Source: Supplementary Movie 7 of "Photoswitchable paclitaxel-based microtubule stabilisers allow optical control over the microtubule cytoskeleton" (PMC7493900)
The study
The authors made light-switchable versions of the microtubule-stabilising drug paclitaxel (AzTax), meant to be switched by 405 nm light, and test what they do to microtubules in cells.

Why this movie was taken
It belongs to the subcellular-illumination experiments in cultured primary hippocampal neurons (called rat in the main text, mouse in the methods), imaged at 9 days in vitro. Neurons express EB3-tdTomato (shown in grey), which labels the tips of growing microtubules. Each neuron was first filmed in medium with 1% DMSO solvent and no AzTax, then again with 0.5 µM AzTax3MP. The printed "DMSO" label indicates that this is the solvent-only recording. One small region of interest (blue box here; called violet in the paper) was pulsed with 405 nm light; exactly when pulsing starts in this recording is unclear. The lower-right inset appears to enlarge the boxed region. Spinning-disk confocal, one frame every 4 s; printed clock 00:00 to 10:00 (min:s). Scale bar 20 µm.

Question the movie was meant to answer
Without the drug, what does EB3 signal do over 10 min inside the 405 nm-pulsed region and in the rest of the neuron?

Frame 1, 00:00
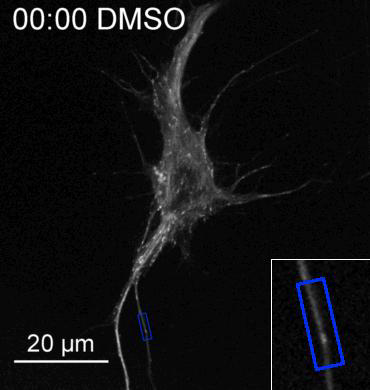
This cultured hippocampal neuron supports its cell body and branching neurites with microtubules that keep exchanging tubulin at their ends. EB3-tdTomato reports where they are growing: EB proteins are known to bind the freshly added, GTP-cap-like tubulin at a growing end and to let go as the lattice behind it matures, so each growing tip normally appears as a short moving comet. Paclitaxel-type drugs stabilise the lattice and disturb this tip pattern. With only DMSO present there is no drug to switch, so this recording tests whether the solvent and 405 nm pulses alone alter growth, through photodamage or bleaching of the reporter.

At the start, the neuron looks intact and many microtubules are probably growing. EB3 forms small bright spots and short streaks through the cell body, the base of the lower process and several thin neurites, over a diffuse background likely made of unbound and weakly lattice-bound EB3. A thinner, dimmer neurite, which contains the target region, parts from the bright lower process some way below the soma. It could be a branch, but a slender strand that leaves the soma separately meets the lower process at the same place, so the target may instead be that strand, crossing the process and running on. Within the region, one brighter spot stands out on the faint shaft, possibly a single growing tip. A still frame cannot show its movement, nor whether this neurite is the axon.

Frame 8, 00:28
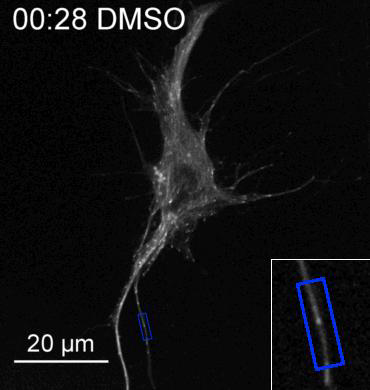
The microtubules in the target neurite are growing away from the cell body, and the EB3 spot noted at the start behaves as a growing tip. That comet advances distally and leaves the boxed region, covering about 2 µm at roughly 0.08 µm/s. A second enters from the cell-body side by about 00:04 and reaches mid-box by 00:28, about 2.5 µm at 0.1 µm/s, so the spot now in the box is not the original one moved backward. Both rates are close to the mean of about 0.08–0.09 µm/s reported for EB3 comets in cultured retinal and sensory neurons (PMC12876149). Tubulin addition at each plus end, with EB3 continually exchanging behind it, probably makes the tip appear to travel.

Both comets head outward, which fits the plus-end-out order of axons, but most growing ends in dendrites point outward too: about 65% near the soma in hippocampal neurons, and more farther out (PMC12876149). Two comets therefore cannot identify the neurite. Elsewhere, the EB3 spots in the soma and the small protrusion beneath it keep rearranging, with no obvious loss of signal. Growth therefore continues in solvent; whether 405 nm pulsing has begun remains unclear.

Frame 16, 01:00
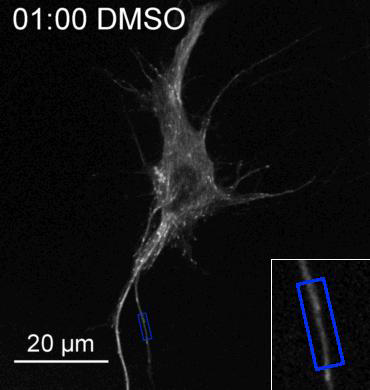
Microtubule growth continues through the target neurite, with one growing end following another outward. The comet that was mid-box at 00:28 keeps moving distally, nears the far edge by 00:48 and has probably become the spot just beyond the box at 01:00. A third comet, close to the box on the cell-body side at 00:40, enters as a bright spot by 00:52 and lies in its upper part by 01:00, at about 0.14 µm/s, a little faster than the first two. By then its patch is broader and dimmer, perhaps because its EB3-binding cap has spread or thinned, or because the tip is slightly out of focus.

Three outward comets with no clear inward one strengthen the case for mostly plus-end-out microtubules here, though the sample is still small. Tips cross the target region without obvious stalling or loss of EB3, which argues against strong local damage if pulses have already begun. The soma and lower protrusion also keep their changing EB3 spots, so the cell as a whole still supports tubulin assembly in solvent.

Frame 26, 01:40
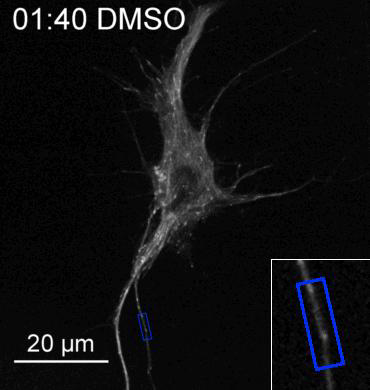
Microtubules in the target neurite keep growing outward, and new growing ends still arrive from the cell-body side. An EB3 comet just proximal to the box at 01:20 enters its upper part by 01:40, at roughly 0.1 µm/s, with another spot already behind it. A separate comet, mid-box at 01:32, lies farther out at 01:40. It may be the broad third patch seen at 01:00 if that tip slowed or paused, or a different end that began growing or came into focus here; the EB3 signal in between is too diffuse to tell. Such gaps are expected when only a few tips occupy a thin neurite.

The small protrusion beneath the soma loses some of its EB3 spots and keeps one near its end. Its microtubules have perhaps stopped growing or shrunk back, as dynamic instability predicts, since EB3 stays bright elsewhere. Solvent, with or without pulsing by now, has not visibly blocked growth.

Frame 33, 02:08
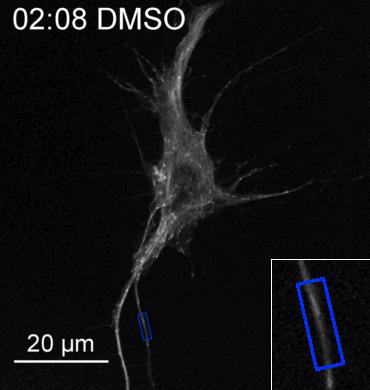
The target neurite still carries several growing microtubules in a staggered row, all elongating outward. The EB3 comet proximal to the box at 01:40 enters it around 01:52 and reaches its upper-middle part by 02:08, covering nearly 3 µm at roughly 0.1 µm/s. The comet ahead of it advances at a similar pace until 02:04, then merges into the diffuse EB3 signal. The comet lowest in the box leaves distally and probably becomes the spot just beyond it at 02:08. The newest signal also stretches into a streak, perhaps a longer EB3-binding cap or two overlapping tips. The shared direction and steady pace give no sign of local damage to assembly.

The protrusion beneath the soma regains EB3 spots near its base, and its end spot, almost still until 01:52, shifts outward by about 2 µm. Microtubules have probably regrown into it, so the earlier loss looks like ordinary turnover, though focus changes could contribute.

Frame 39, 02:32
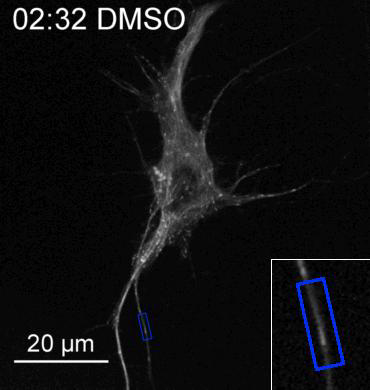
One growing end in the target neurite apparently loses its comet, and growth then resumes in the same stretch. The EB3 streak in the upper-middle box at 02:08 fades into the diffuse shaft signal by 02:12. A compact comet appears at nearly the same place at 02:20 and runs distally through mid-box, reaching its lower part by 02:32. Either one tip paused and restarted, briefly losing its EB3-binding cap, or a different microtubule began growing or came into focus. The comet moves at roughly 0.15–0.2 µm/s, faster than earlier ones, and another spot approaches from the cell-body side by 02:28. Assembly therefore remains active in solvent, and one brief lapse is no evidence of light damage.

In the protrusion beneath the soma, the end spot stays almost still, dims from about 02:28 and is nearly gone by 02:32, while EB3 spots persist nearer the base. Its microtubules have probably stopped growing at the end, where EB3 leaves as the cap matures, although a focus shift could also hide this thin tip.

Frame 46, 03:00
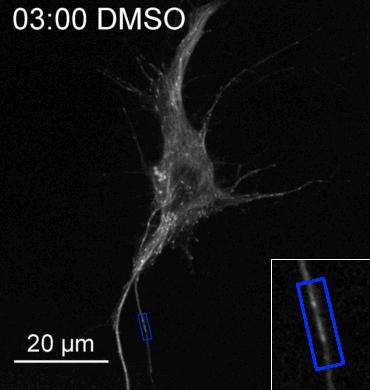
Two microtubules now elongate outward through the target neurite at different speeds. The comet in the lower box at 02:32 has gone out of its distal end by 02:48. The spot approaching then enters by 02:40 and advances about 3 µm to the lower part of the box by 03:00, near 0.15 µm/s. Behind it, another comet appears by 02:48 and covers only about 1 µm in 12 s, so the gap widens from roughly 1.4 to 2.3 µm. Since both ends sit in the same short stretch of shaft, their rates are probably set end by end, for example by differences in cap state or bound regulators, rather than by a shared local effect such as light damage. Assembly in solvent remains robust.

In the protrusion beneath the soma, an end spot is back by 02:40, about 1 µm nearer the soma than where the last one faded. It moves outward slightly, then dims again, while EB3 nearer the base shifts outward. The loss at 02:32 was therefore temporary: growth may have resumed from a microtubule that had shortened a little, or another tip may have arrived or come into focus.

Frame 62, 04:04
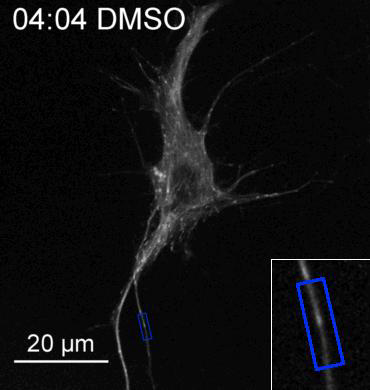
Microtubules keep growing outward through the target neurite, and the number growing inside the region at any moment varies from three to none. The slower comet of 03:00 speeds up: it passes the distal end of the box by about 03:30, more than 4 µm farther on, at about 0.14 µm/s, so its early lag was transient. At 03:12 a further comet stands close behind it, about 2 µm inside the box, where no separate tip was distinct 4 s earlier. It may be a rescued or newly started microtubule, or one that the other comet had masked. It follows outward at roughly 0.15 µm/s, lingers at the distal edge from 03:36 and is probably gone by 03:48, when the box holds only diffuse EB3.

Meanwhile a fresh comet waits just proximal at 03:44. It enters by 03:52 and is mid-box at 04:04, having moved over 3 µm in 20 s (about 0.17 µm/s), with a streak following behind. So brief a gap probably reflects irregular arrivals in a shaft with few microtubules; a lasting light effect should have hindered this crossing too.

The protrusion beneath the soma draws in its thin end by about 2 µm up to 03:16, leaving a bent, EB3-bright foot that becomes diffuse by about 03:48. It has probably retracted while growth lapsed there, although the blur could mean the tip has left focus.

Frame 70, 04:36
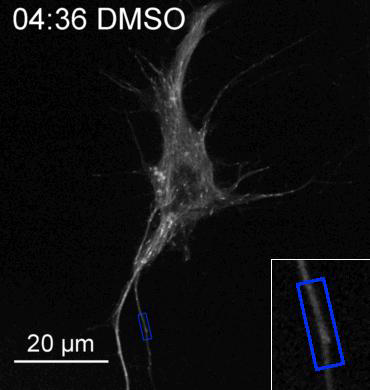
The target neurite extends another microtubule through the region, now the only clear one there. The streak that trailed behind at 04:04 enters as a compact EB3 comet at 04:08, reaches the upper box by 04:16 and lies in the lower part by 04:32. It covers about 3.3 µm in 24 s, or 0.14 µm/s. Its signal blurs around 04:20 and sharpens again while its position keeps advancing, so a brief change in EB3 cap size or focus explains this better than stalled growth. At 04:36 it is dimmer and no farther on, so this end may have paused, losing part of its cap. The comet ahead becomes indistinct after about 04:12, so its exit is not certain. By 04:36 no obvious follower waits proximally, consistent with the irregular arrivals seen before.

The protrusion beneath the soma regains a discrete EB3 spot at its end, about 1 µm beyond the diffuse patch of 04:04, although its outline is hardly longer. A microtubule has probably grown into the tip that was already there, but refocusing may contribute, since spots in the soma also look sharper.

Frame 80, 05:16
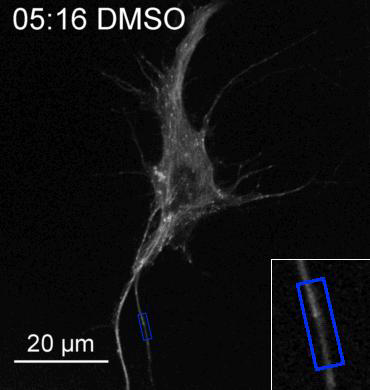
Growing ends in the target neurite become more frequent again, and one apparently starts inside the region. At 04:40 a second EB3 comet appears about 2 µm inside the box, behind the one seen at 04:36, and by 04:44 it is mid-box. No distinct comet waited proximally at 04:36, and coming from outside the box in 4 s would have required about 0.5 µm/s, far faster than any here. More probably a resting microtubule was rescued, a new one began growing, or a tip came into focus.

This follower advances at about 0.15 µm/s and closes on the leader, which has barely moved since 04:32, until their signals form one bright streak by 04:56. That brightness probably comes from overlapping caps, not more EB3 per tip. The leader had only paused, since the streak moves on and reaches the distal end by about 05:08. Another comet enters by 05:04 and travels roughly 1.8 µm to the upper-middle box by 05:16, again outward. Nothing suggests that light locally suppresses assembly.

In the protrusion beneath the soma, EB3 stays discrete at the end, which shifts by nearly 1 µm, consistent with continued growth or slight bending.

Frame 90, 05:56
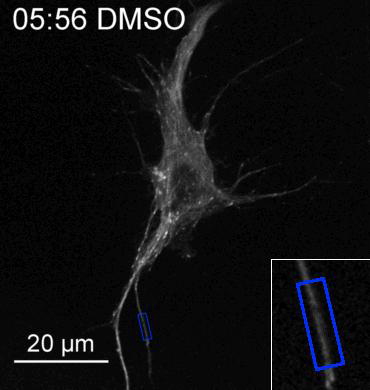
Two microtubules complete their outward growth through the target neurite, leaving the region briefly without a distinct growing end. The EB3 comet in the upper-middle box at 05:16 brightens by 05:24, blurs at 05:28 and has probably reached the lower box by 05:36, at roughly 0.1–0.15 µm/s. A second spot now trails it by about 1 µm. No follower was distinct before the blur, so this may be a rescued or newly started microtubule, or one coming into focus. The leader crosses the distal end by about 05:48; by 05:56 EB3 spots lie just beyond it and only diffuse signal remains inside. Earlier gaps refilled, so this one alone does not show light suppressing growth.

The protrusion beneath the soma changes more abruptly: from 05:36 its end draws back, about 1 µm by 05:44 and 1–1.5 µm by 05:56, into a blunt, loop-like tip that keeps EB3 spots. The protrusion has probably retracted or curled, perhaps by actomyosin contraction bending its microtubules, although a focus shift may contribute.

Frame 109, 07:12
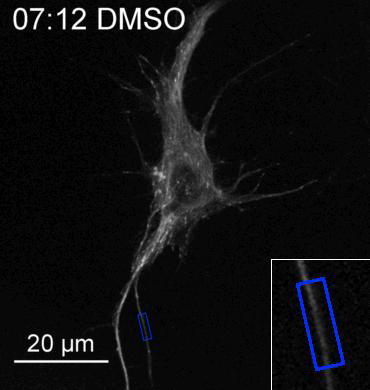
Outward microtubule growth in the target neurite becomes sparse but does not stop. For almost a minute after 05:56 the region holds mostly diffuse EB3 with no clear comet. One then appears just proximal to the box at 06:48 and lies in its upper part by 07:00, having moved over 1.5 µm at roughly 0.13 µm/s. By 07:08 it has blurred into the shaft signal, so whether this end kept growing, paused or left focus is unclear. Another appears just beyond the distal end at 06:44 with nothing crossing the box before it, so growth probably starts or resumes there. Normal speed argues against blocked assembly, although this lull is longer than earlier ones, and chance arrivals cannot be separated from a mild light effect.

The protrusion beneath the soma sends a thin thread out of its blunt, loop-like end. An EB3 spot leads the thread from about 06:08 to 06:44, advancing about 2.5 µm at 0.07 µm/s, so a microtubule is probably growing into a fresh filopodium. The thread then fades while the blunt end gives way to short, pointed projections carrying EB3 by 07:12. Actin remodelling probably reshapes the protrusion while microtubules probe it. A fine twig also becomes visible from about 06:08 beside a short neurite on the far side of the soma and persists, perhaps a filopodium invaded by a microtubule or one that has come into focus.

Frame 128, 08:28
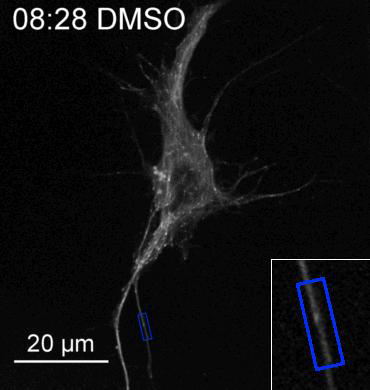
Outward microtubule growth in the target neurite picks up again, so the earlier lull was temporary. A compact EB3 comet appears in the upper box at 07:16, only about 0.5 µm beyond where the last end was clear at 07:00. That end has probably paused and resumed, since steady growth would have carried it about 2 µm; a different microtubule is also possible. It is mid-box by 07:24 and advances just over 1 µm by 07:36. By 08:04 the box holds two spots with another at its proximal edge. The last one probably reaches mid-box by 08:28, about 2.5 µm at near 0.1 µm/s, while fainter EB3 persists ahead of it. This recovery late in the recording favours irregular arrivals over lasting suppression by light or loss of reporter, though it still cannot show when pulsing began.

In the long thin neurite that leaves the upper soma, one comet starts at about 07:20 and runs back toward the cell body for 6–7 µm by 08:28, at about 0.1 µm/s. This neurite therefore holds some minus-end-out microtubules, as dendrites are known to, while no clear inward comet appears in the target.

Beneath the soma, the several pointed projections give way to one slender extension with EB3 at its end, longest at about 07:52–08:04. It then shortens by 1–2 µm and becomes blunter. Microtubules probably entered it without stabilising it, while actin remodelling kept changing its shape; focus drift could exaggerate the shortening.

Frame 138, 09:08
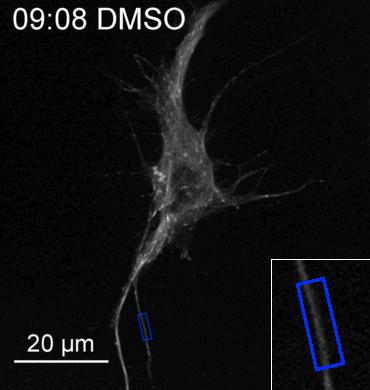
Two more microtubules grow outward through the target neurite at a pace at least as fast as before, so assembly there remains vigorous late in the solvent recording. The EB3 comet in mid-box at 08:28 sharpens and reaches the distal quarter by 08:40, about 2 µm in 12 s (roughly 0.15–0.2 µm/s), and is probably the spot just beyond the box at 08:56. A second comet is mid-box by 08:48 and travels about 1.5 µm to the distal part by 08:56, at a similar speed. It was not distinct farther back at 08:40, so it may have resumed growth, started there or come into focus. By 09:08 only diffuse EB3 remains inside; earlier gaps of this kind refilled, so this one need not reflect light damage.

The protrusion beneath the soma keeps its length, but its slender end becomes a small cluster of EB3 spots by 09:08. Several microtubules may be growing or bending within a remodelling tip, though its thin stalk is partly lost in the background.

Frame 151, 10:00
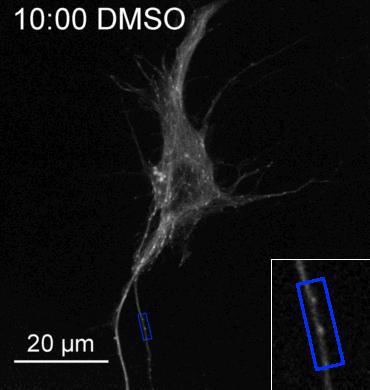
Microtubules refill the target neurite with growing ends, so solvent has not lastingly suppressed assembly by the end of the recording. The region holds mostly diffuse EB3 through 09:16. A comet is then mid-box by 09:28 and moves about 2 µm to the distal quarter by 09:56, near 0.07–0.08 µm/s, one of the slower ends here, perhaps joined by a second tip around 09:44–09:48. A faint spot at the distal edge at 10:00 is probably its last trace. Two more comets lie at or just above the proximal edge at 09:44, and at 10:00 spots sit in the upper and middle box. These are probably the same two ends grown outward, but the spots fade between frames, so their speed is uncertain and one may have paused or started inside. Arrivals are irregular but growth persists, which argues against cumulative photodamage or severe bleaching if pulses were delivered here. Any loss of comets with AzTax3MP could then be attributed more confidently to the drug.

The protrusion beneath the soma changes its EB3 cluster into a narrow, pointed tip that reaches 1–2 µm farther out. Microtubules may be advancing into it as actin reshapes it, though focus could contribute.

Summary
Microtubules in this neuron keep assembling throughout the 10 min recording. EB3 is known to bind newly added tubulin at growing ends and to let go as the lattice matures, so its comets report growth. In the target neurite, comets repeatedly travel away from the cell body at about 0.07–0.2 µm/s, and none clearly moves inward. Usually the region holds none to three: one at 00:00, a streak with another tip beyond it at 02:08, three at 03:12 and one mid-box at 04:04. Only diffuse EB3 remains at times, including around 03:48, 05:56 and 09:08, with the longest sparse period from about 05:56 to 07:12. Growth recovers by 07:16–08:28, and two clear comets occupy the region at 10:00. Some apparently pause, restart or first appear inside it. The soma keeps EB3 spots throughout, while the protrusion beneath it lengthens, draws in by 03:16 and again from 05:36, sends out a thin EB3-tipped thread by 06:44, becomes several points by 07:12, then a slender extension, and ends with a narrow tip.

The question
Without the drug, EB3 comets continue inside the boxed region and in the rest of the neuron, with no lasting loss. Comets cross or appear in the box from 00:00 to 10:00, and every gap refills. The frames at 00:00, 04:04 and 10:00 show discrete tips there; 07:12 shows a temporary lull. The soma and other neurites stay EB3-positive: mean signal in the soma falls by only about 4% over the recording. In the box it falls by roughly 15%, no more than in the shaft just proximal to it, so no bleaching specific to the pulsed region is evident. The movie answers the question partly: persistent growth is clear, but the start of pulsing cannot be seen and comets in the box are few, so a small light effect remains possible. In the matching AzTax3MP recording of this neuron, comets cross the box early and become sparser in its second half without ceasing, so the drug's effect needs that comparison across more cells.

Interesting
First, all clear comets in the target neurite move outward, whereas other processes of the same cell also carry some inward ones: in the long thin neurite leaving the upper soma (about 05:10–05:45 and 07:20–08:28) and in the thick upper process (about 04:00–05:00). This suggests uniform plus-end-out microtubules in the target, as in axons, and mixed order elsewhere, as known for dendrites (PMC12718633). The directions are clear, but axon identity is a guess, and whether the target is a branch or a separate neurite crossing the lower process is unsettled. Axon and dendrite markers would test this. Apparent starts inside the region could be rescue, nucleation or focus; labelled tubulin would help.

Second, a bright EB3 cluster at one edge of the soma persists in place from 00:00 to 10:00, unlike travelling comets. It could be aggregated or lysosomal reporter, since commonly used red fluorescent proteins can aggregate in neurons (PMC9278655), or a site of crowded microtubule growth. Its persistence is clear but its identity is uncertain; photobleaching recovery, lysosome and Golgi markers, or endogenous EB3 staining would help.

Third, the protrusion beneath the soma repeatedly changes shape while carrying EB3. Microtubules may enter it transiently as actin remodels it. The shape change is fairly certain, the mechanism a guess; z-stacks with an actin marker and low-dose nocodazole could separate these.

